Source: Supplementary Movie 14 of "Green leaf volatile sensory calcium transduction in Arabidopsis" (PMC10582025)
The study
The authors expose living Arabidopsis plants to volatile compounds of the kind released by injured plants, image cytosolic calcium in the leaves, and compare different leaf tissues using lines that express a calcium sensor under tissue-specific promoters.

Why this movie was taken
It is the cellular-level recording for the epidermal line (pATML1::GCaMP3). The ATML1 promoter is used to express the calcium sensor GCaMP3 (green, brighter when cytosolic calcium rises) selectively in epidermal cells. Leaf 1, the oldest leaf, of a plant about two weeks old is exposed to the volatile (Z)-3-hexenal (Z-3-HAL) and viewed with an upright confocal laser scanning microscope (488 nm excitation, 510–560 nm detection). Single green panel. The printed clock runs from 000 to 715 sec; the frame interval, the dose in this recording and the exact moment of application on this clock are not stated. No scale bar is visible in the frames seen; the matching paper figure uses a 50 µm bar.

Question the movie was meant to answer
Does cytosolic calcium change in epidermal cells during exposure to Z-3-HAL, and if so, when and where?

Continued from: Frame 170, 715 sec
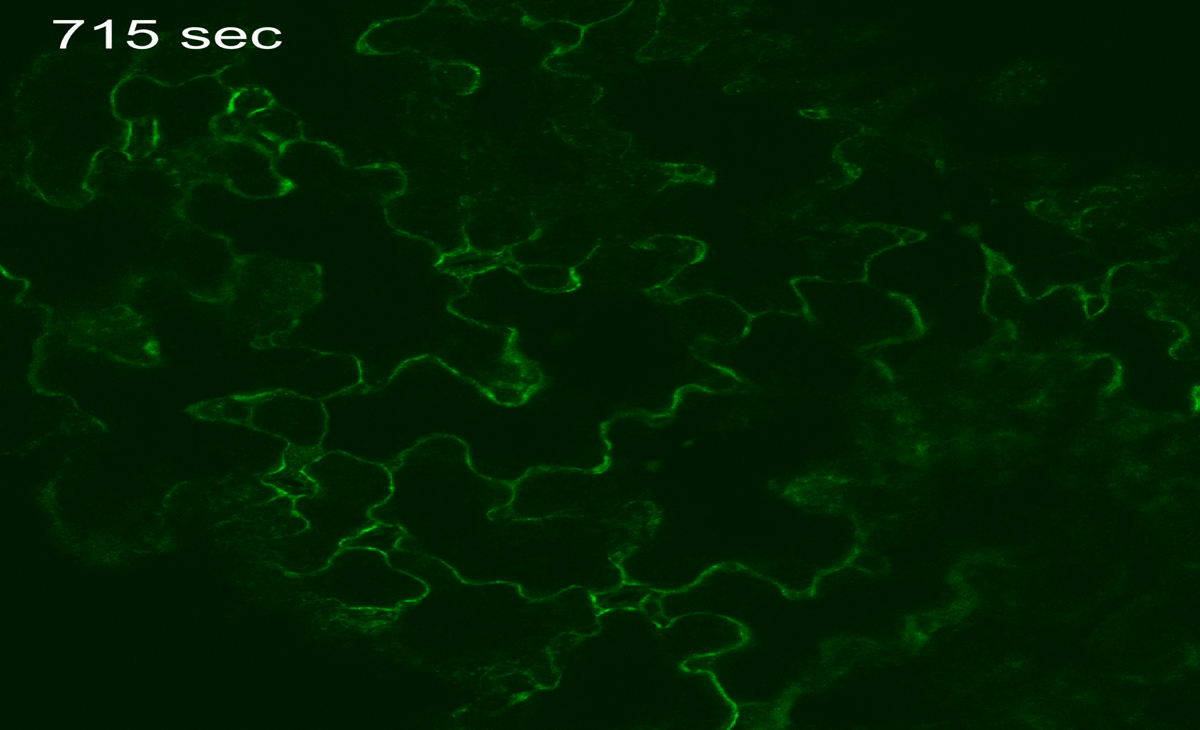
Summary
Pavement cells and stomata form the leaf's outer layer. Their pumps and exchangers normally keep cytosolic calcium low, and GCaMP3 brightens when calcium enters faster than it is removed. The large vacuole confines cytosol to a thin layer, so the response appears mainly as lobed cell margins.

From 0 to about 186 sec the epidermis stayed near rest; the faint patches that came and went were mostly leaf movement. From about 215 sec margins across the field brightened, and by 372 sec many pavement cells reported raised calcium. The rise was gradual, with no visible front, spike or oscillation. Along margins that stayed in the section it continued at a nearly steady pace to the end at 715 sec, without plateau or recovery. Entry probably exceeded removal throughout.

Leaf movement changed which margins were sampled, notably around 150–160, 512–545 and 609–622 sec. However, GCaMP3 kept rising between these shifts: by about a tenth from 558 to 600 sec and about a fifth from 626 to 715 sec, with the view nearly constant.

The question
Yes, cytosolic calcium very probably rises in epidermal cells during this recording, but the movie answers the question only partly. Frames at 0 and 186 sec show the resting state; those from 215 to 372 sec show the onset, and those to 715 sec show the continuing climb. Stomata and pavement margins faintly traced at 0 sec are the ones that later brighten, so a similar section was in view and focus alone is unlikely to explain the gain. The response is widespread, in pavement cells and around stomata, and most of the field starts within a few tens of seconds. The delay after Z-3-HAL cannot be given, its causal role needs a solvent control, and focus shifts prevent precise cell-by-cell timing.

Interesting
First, calcium climbs for about eight minutes instead of peaking. In the study's companion cellular recording of the guard cell line (Movie 12), signal peaks within tens of seconds of onset and then declines, whereas the whole-leaf epidermal recording (Movie 11) also climbs for minutes. Continued influx as the volatile accumulates, or impaired removal by a reactive aldehyde, could explain the ramp. The ramp is fairly certain; its cause is unknown, and dose and exposure may differ between recordings. Washing out the volatile and using a ratiometric sensor would help.

Second, the rise has no travelling front, unlike the mesophyll companion (Movie 13), where brightening sweeps across the field in about a minute. Each epidermal cell may respond to volatile arriving locally rather than to a relay from neighbours. I am moderately sure of the pattern. Rapid focal stacks, local exposure and blocked plasmodesmata would test it.

Third, the stomata, recognisable by paired lines around a slit, are faintly visible at 0 sec and among the brightest structures later, yet show no clear lead over pavement cells. Denser cytosol or stronger expression could explain their brightness. Stomata can be an entry route for volatiles [PMC9528081], but this movie does not show entry there. Imaging guard cells and pavement cells together with a ratiometric sensor, in plants with open and closed stomata, would separate these possibilities.

